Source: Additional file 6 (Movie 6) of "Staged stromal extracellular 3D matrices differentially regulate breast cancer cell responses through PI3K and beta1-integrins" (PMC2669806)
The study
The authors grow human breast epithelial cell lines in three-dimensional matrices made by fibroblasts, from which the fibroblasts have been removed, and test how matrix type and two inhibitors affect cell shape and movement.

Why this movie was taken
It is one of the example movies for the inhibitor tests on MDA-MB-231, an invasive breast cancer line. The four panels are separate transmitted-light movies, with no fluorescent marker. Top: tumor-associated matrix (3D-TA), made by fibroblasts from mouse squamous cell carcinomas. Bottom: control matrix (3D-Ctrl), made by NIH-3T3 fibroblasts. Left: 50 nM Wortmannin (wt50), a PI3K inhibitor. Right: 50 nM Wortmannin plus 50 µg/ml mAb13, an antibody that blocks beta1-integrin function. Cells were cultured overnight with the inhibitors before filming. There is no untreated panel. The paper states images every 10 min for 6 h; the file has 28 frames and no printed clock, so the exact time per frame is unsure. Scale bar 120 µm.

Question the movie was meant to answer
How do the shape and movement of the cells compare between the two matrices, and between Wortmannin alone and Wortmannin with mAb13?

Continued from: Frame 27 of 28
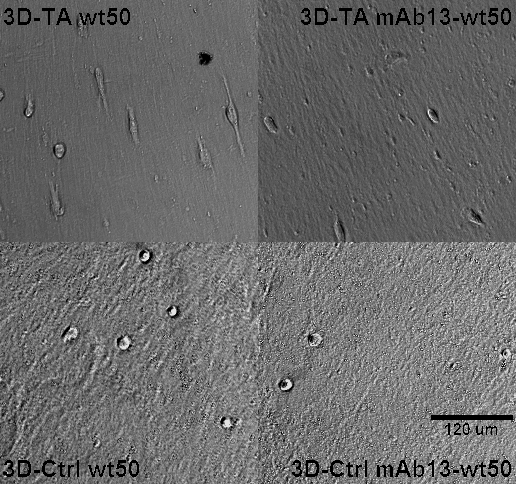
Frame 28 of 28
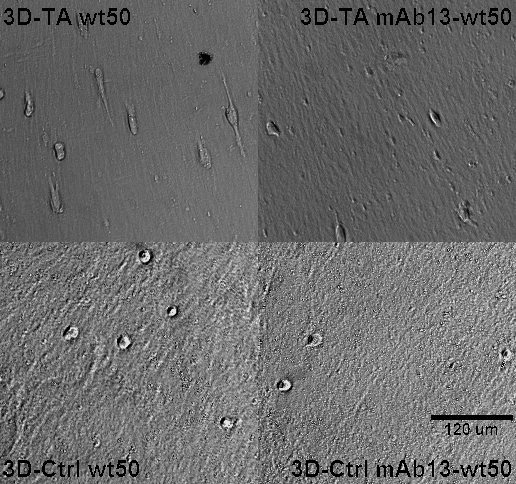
A rounded Wortmannin-treated cell on tumor-associated matrix is probably dividing as the movie ends. The smooth cluster cell, circular and then oval, is now about 30 µm long along the fibres, with a lobe at each end and a shallow waist, as expected when anaphase is followed by a cleavage furrow. Chromosomes are unmarked and separation is not reached, so re-spreading is not excluded. Its rounding was therefore probably mitotic rather than lost adhesion.

Its neighbours still migrate along the fibres. The uppermost full spindle pushes its thin tip roughly 15 µm ahead with its rear nearly held. The central spindle does the reverse, drawing in its lower taper by about 12 µm as its upper end gains about 6 µm. The lower cluster spindle advances upward by 6-8 µm.

With mAb13 there, the broad lower right-hand cell turns irregular and shifts about 15 µm across the fibres, while the edge oval becomes angular, again suggesting short-lived contacts.

On control matrix, Wortmannin-treated cells stay compact and nearly still; one mAb13-treated cell regains a short point.

Overall, beta1 blockade on tumor-associated matrix appears to destabilize spindle shape and fibre guidance more than it stops movement. On control matrix its effect is less clear, because most cells are already compact and few. Without untreated cells, Wortmannin's own contribution remains unknown.

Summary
MDA-MB-231 cells move by pushing out a process, gripping matrix and pulling the rear in. In other work, actin, myosin and integrins drive this, with PI3K signalling supporting the front. Times are unsure: 28 frames span about 4.5 h at 10 min per frame, or 6 h if they cover the stated period. On tumor-associated matrix with Wortmannin alone, most cells stayed spindles parallel to the fibres. Their ends extended and retracted out of step, with rear release (frames 18-22, about 3-5 h), reversals and temporary collapses (frame 24); one rounded cell was probably dividing at the end. With mAb13 added, cells there cycled between round, angular and elongated forms. One spindle collapsed at frame 14 (about 2-3 h), yet most cells kept moving. On control matrix with Wortmannin alone, the strand-side cell and an oval neighbour ended roughly 95 and 85 µm from their start, but by frame 28 the remaining cells were compact and nearly still. The three mAb13-treated cells there were mostly compact, with short-lived processes.

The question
Partly answered. Under Wortmannin alone, tumor-associated matrix supports long, fibre-aligned spindles moving along one axis (frames 1, 7, 16, 28). Control-matrix cells are mostly shorter or rounder, though one was a forked spindle at frame 16, and some travelled as far. Adding mAb13 on tumor-associated matrix destabilizes spindles and weakens alignment (frames 14, 21, 24-28) without stopping travel: of the four cells present from the start, three moved roughly 45-85 µm net and one under 10 µm. On control matrix the added effect is unclear: the three mAb13-treated cells moved about 50, 30 and 4 µm. This movie has few cells and no untreated or mAb13-only panel, so it cannot rank speeds or separate the inhibitors. In companion movies of other fields, untreated cells on tumor-associated matrix are also mostly aligned spindles, and mAb13 alone gives mostly compact cells that change shape. The loss of spindles therefore probably comes largely from beta1 blockade. Untreated control-matrix cells include short, compact ones too, so compactness there need not be due to Wortmannin.

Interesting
1. Spindles on tumor-associated matrix reverse without turning. The uppermost full spindle went up and came back; the central one ended near its start. Fibres may set an axis while the front is chosen by competing ends. The reversals are clear, the cause is a guess. Test: track cells with a Rac reporter, with and without Wortmannin.

2. Beta1-blocked cells on tumor-associated matrix travel while repeatedly losing shape; the panel-edge cell moved over 150 µm after frame 7. They may use other integrins, incomplete block or weak-adhesion contractile movement. The travel is clear, the mechanism uncertain. Test: beta1 knockout, alphav blockade, and ROCK or myosin inhibition, with adhesion imaging.

3. Wortmannin-treated cells on control matrix round up and slow late on, including the former forked spindle. Softer or less aligned matrix may not sustain polarity, but photodamage or changing drug activity could also explain it. Moderate confidence, as cells are few. Test: untreated controls, less light, fresh drug with phospho-Akt measurement, and matrix stiffness mapping.

4. The rounded cluster cell on tumor-associated matrix stayed nearly circular from frame 22 to 26, then stretched along the fibres and pinched at mid-length by frame 28. Division is probable, but not complete. In micropatterned cells, retraction fibres left by interphase adhesions orient the spindle (PMC4910015), so aligned matrix might orient division here. Test: a histone marker and longer filming, comparing division angles with fibre angles.

